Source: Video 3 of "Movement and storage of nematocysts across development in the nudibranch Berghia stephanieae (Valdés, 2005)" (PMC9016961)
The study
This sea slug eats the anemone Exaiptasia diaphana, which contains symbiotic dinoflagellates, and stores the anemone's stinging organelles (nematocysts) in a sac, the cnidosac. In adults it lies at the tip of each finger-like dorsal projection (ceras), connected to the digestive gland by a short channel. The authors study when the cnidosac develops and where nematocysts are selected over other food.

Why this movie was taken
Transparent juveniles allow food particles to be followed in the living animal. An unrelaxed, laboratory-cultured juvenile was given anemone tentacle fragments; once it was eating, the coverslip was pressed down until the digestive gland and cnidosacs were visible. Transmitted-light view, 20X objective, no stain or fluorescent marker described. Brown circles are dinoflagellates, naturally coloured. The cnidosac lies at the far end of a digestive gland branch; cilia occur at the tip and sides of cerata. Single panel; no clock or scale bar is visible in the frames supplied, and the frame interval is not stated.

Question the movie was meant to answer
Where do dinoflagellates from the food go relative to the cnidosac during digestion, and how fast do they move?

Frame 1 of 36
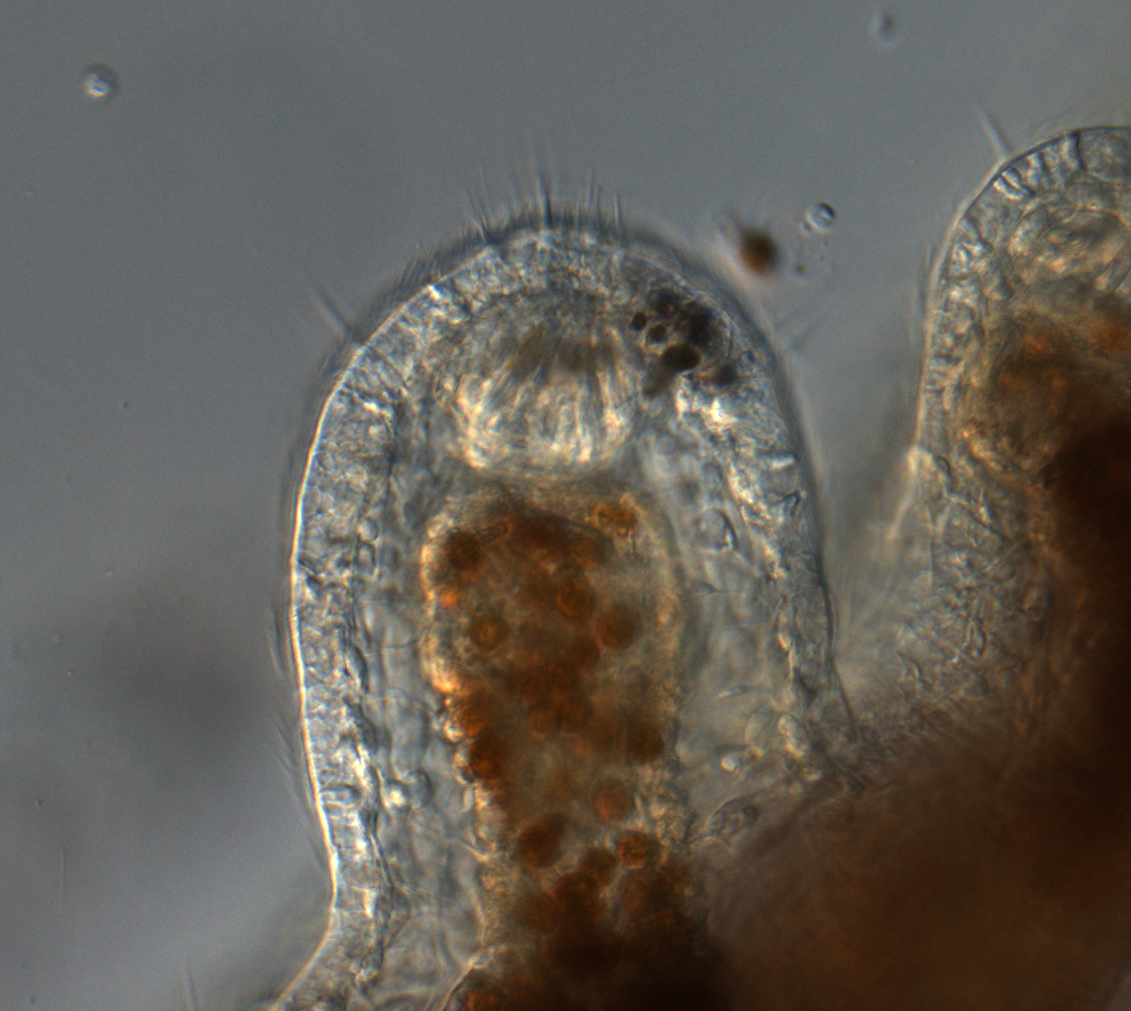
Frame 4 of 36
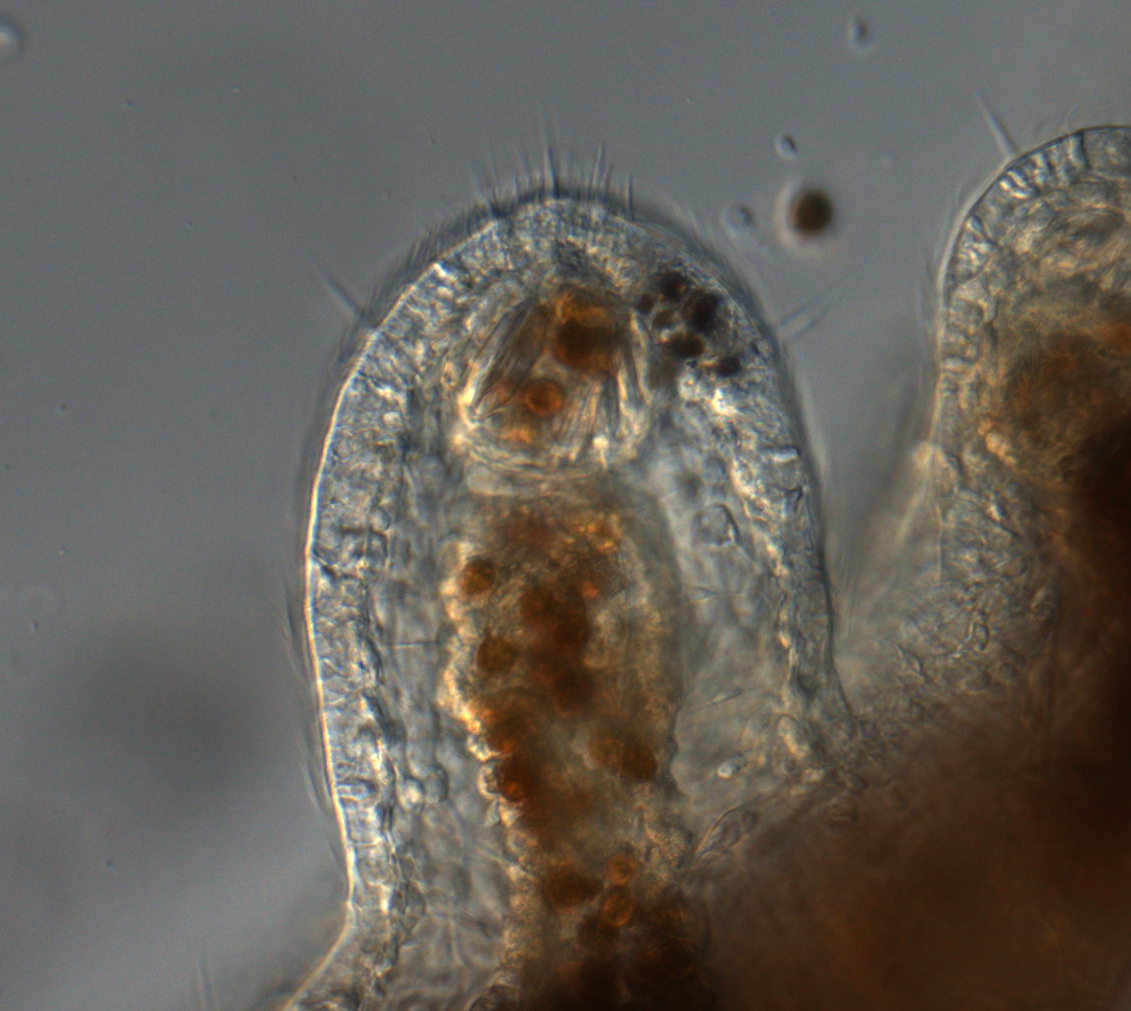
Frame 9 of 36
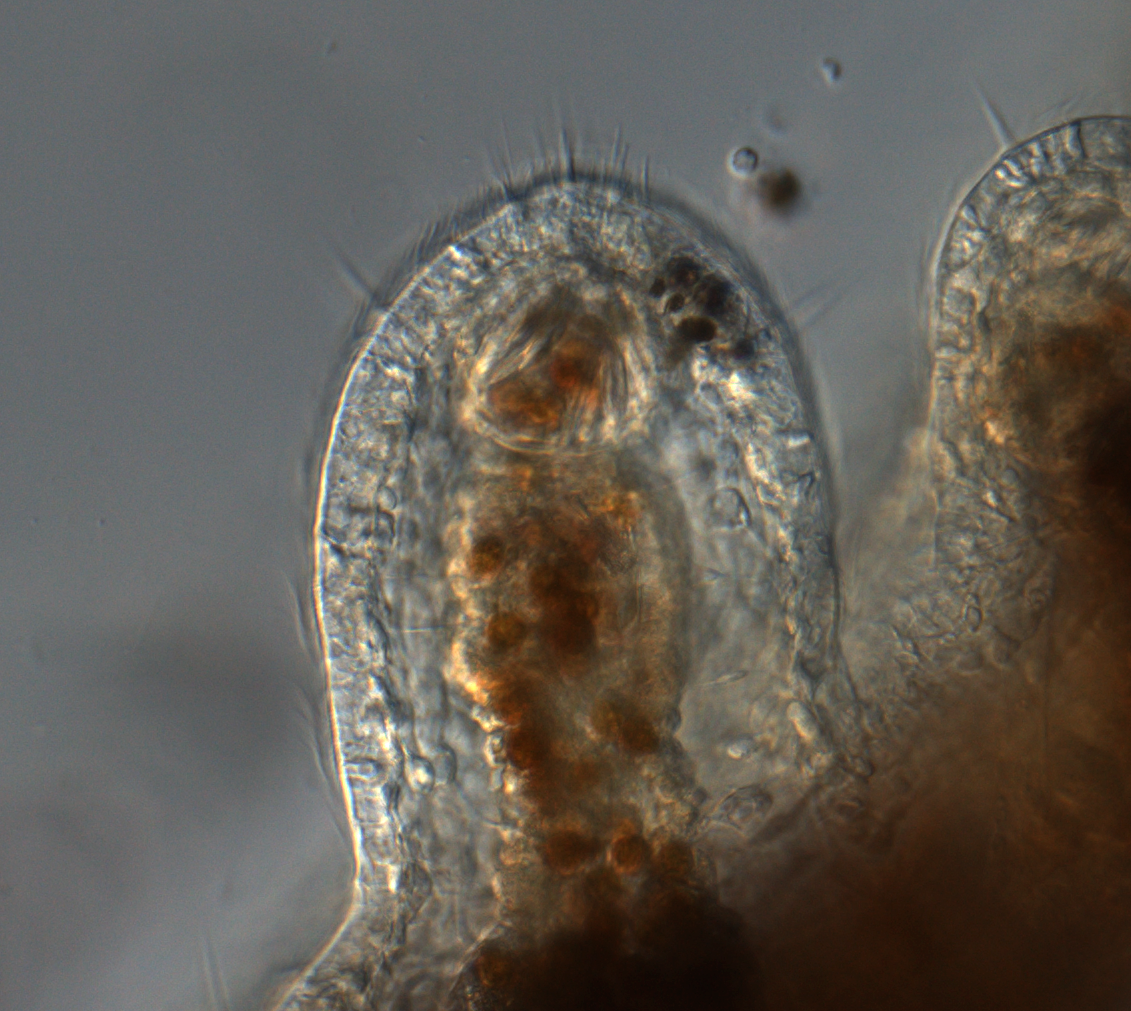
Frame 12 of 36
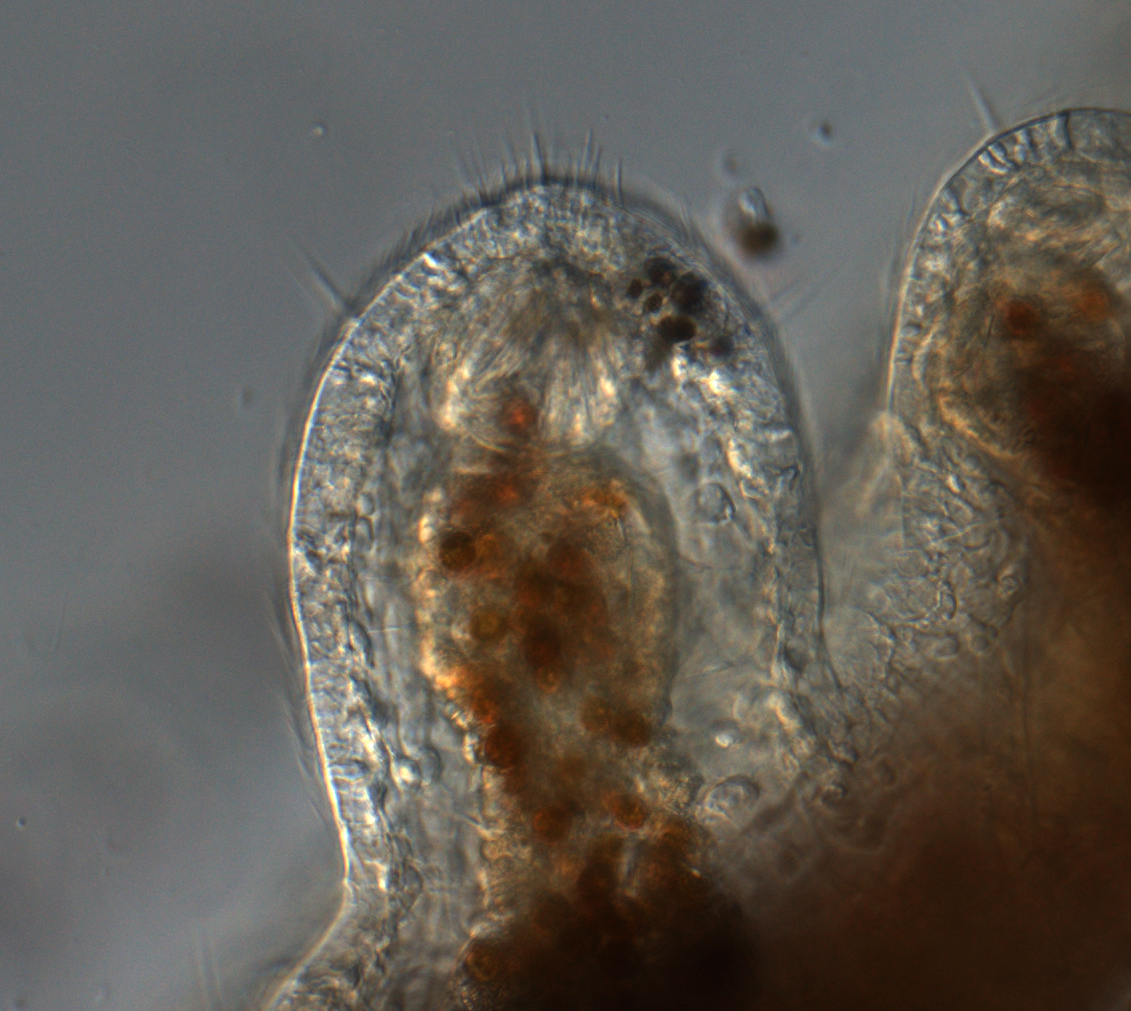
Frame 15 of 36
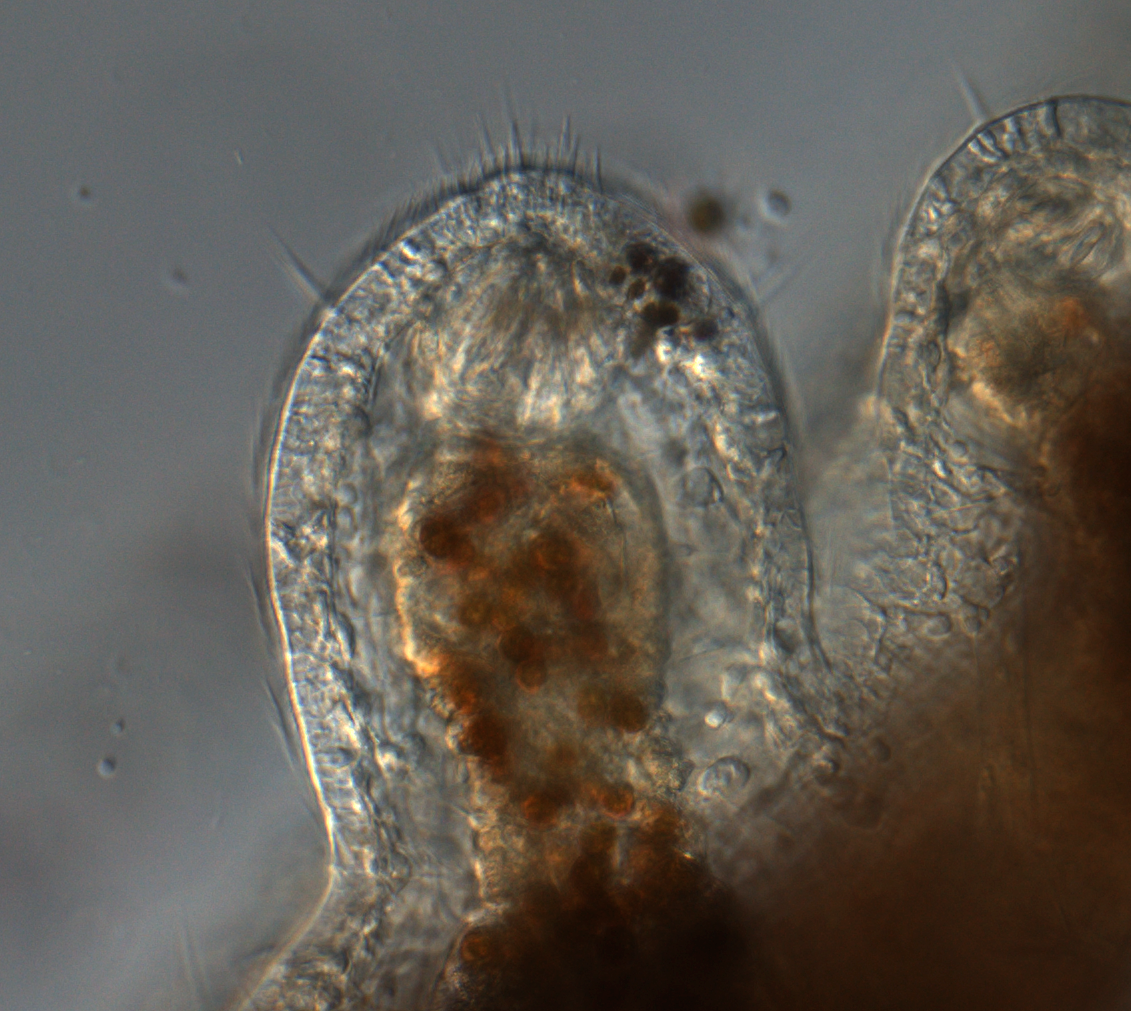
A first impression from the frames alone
Algae make a complete round trip through the cnidosac while the nematocysts stay. Frames: brown food bridges the junction at frame 2, algae sit between the rod bundles by frames 3-4, stream back mostly in frames 10-12, and the last obvious one leaves by frame 15. The rod bundles remain and close over the vacated space. Inference: the sac takes in mixed food and rinses out what is not held, so sorting acts at least partly inside the sac by retention. Capture of new nematocysts was not seen, and some algae could remain outside the focal plane.

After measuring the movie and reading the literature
Algae briefly enter and leave the sting sac
In one filmed event, food algae were pushed into the sac where a young sea slug stores stolen stinging capsules and were washed out again within about three seconds while the bundles of stored capsules remained in view, an event the authors had already reported and illustrated.

What is missing comes first. This movie does not show a new stinging capsule being caught, and it holds one event in one ceras of one pressed animal. Selective capture therefore cannot be tested here.

The observation itself is real. Brown algae bridge the neck of the sac at frame 2, lie between the rods at frames 3 to 8, move back from frame 9, and have left the neck by frames 15 to 16. Brown pixels in a sac region that follows the tip rise from 228 at frame 1 to 7,279 at frame 6 and are back to 242 at frame 13, where they stay near baseline; a body-wall control stays flat. Time labels in the paper's figure imply 0.2 s per frame, so the trip takes under three seconds.

The rod bundles remain. The right bundle of frame 1 matches frames 11 to 36 at 0.79 to 0.84, against 0.18 to 0.56 for a mismatched location. A frame-3 reference matches later frames poorly, 0.52 to 0.68 from frame 12, and ridge counts are crude. So bundles persist, but loss of a single rod is not excluded.

The gland narrows as algae enter and widens as they leave, which fits pumping. Against a simple version, a second narrowing at frames 20 to 24 sends no algae into the sac. The cause is inferred from timing alone.

The interpretation is partly supported. Algal entry rules out an entrance that blocks everything except nematocysts. But in the companion movie a free nematocyst also comes back out: the authors trace it, and I see a rod in the neck at frame 100 and a streak on the gland side at frame 101, while another rod then sits in the neck. Outflow is not specific to algae. What stays is probably what cells have already engulfed. Confocal images of fixed juveniles, with algae in the gut and none visible in the sac, agree, as do adult sections. Algal entry was seen in 0 of 2 other movies; one was measured in full, the other only by eye because tracking failed.

The finding is already published from this movie. Fig. 7 is the event, and the abstract and Discussion conclude that selection occurs inside the cnidosac, probably in cnidophages. Other papers opened gave no live algal trip in the passages read. What is left is a time course and a weak lead on gating.

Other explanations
1. Algae pass above or below the sac (about 4%). Against: they enter and leave through the neck and lie between and over the rods. Single plane leaves some doubt.
2. Focus or drift artefact (about 1%). Against: registered measurement and flat control region; no brown returns when the view shifts at frames 34-36.
3. Coverslip pressure as a contributor (about 30%, not exclusive of the main explanation). For: the coverslip was pressed until the gland and sac were visible. Against: the paper describes the pumping as general during feeding, but under the same preparation. Not testable here.
4. Some algae retained out of plane (about 10%). Against: brown returns to baseline; fixed confocal juveniles and adult sections show none in the sac, but those are other animals.
5. Entrance as an absolute barrier to algae: excluded by 1 event. Partial gating at the entrance remains open.

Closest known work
PMC9016961 (opened; the source, nearest): same movie, same event, same inference. Left as new: only the brown-signal time course, the bundle-match measurement and a second squeeze without entry.
PMC6234619 (opened, passages): cnidosac morphology; a distal sac holding only occasional zooxanthellae in Bulbaeolidia alba; no live round trip in the passages read.
PMC12205514 (opened, passages): cnidophages described as selective for nematocysts, with gene expression; no live particle flow in the passages read.
PMC12590869 (opened, passages): selective nematocyst incorporation in another aeolid; the passages returned were references only, including the source paper.

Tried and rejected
Counting rods by line profiles: too crude and partly hidden by algae. Tracking the sac in Additional file 2: lost after about frame 80, so no measurement is claimed. Gland width at frames 35-36 (3 px): unreliable, template match shifted. Gland width is a brown-pixel proxy, not a wall trace; the kymograph was only read by eye. Drift, focus and a control region were checked and do not explain the brown signal. The earlier wording that most stored capsules stay was narrowed to bundles.

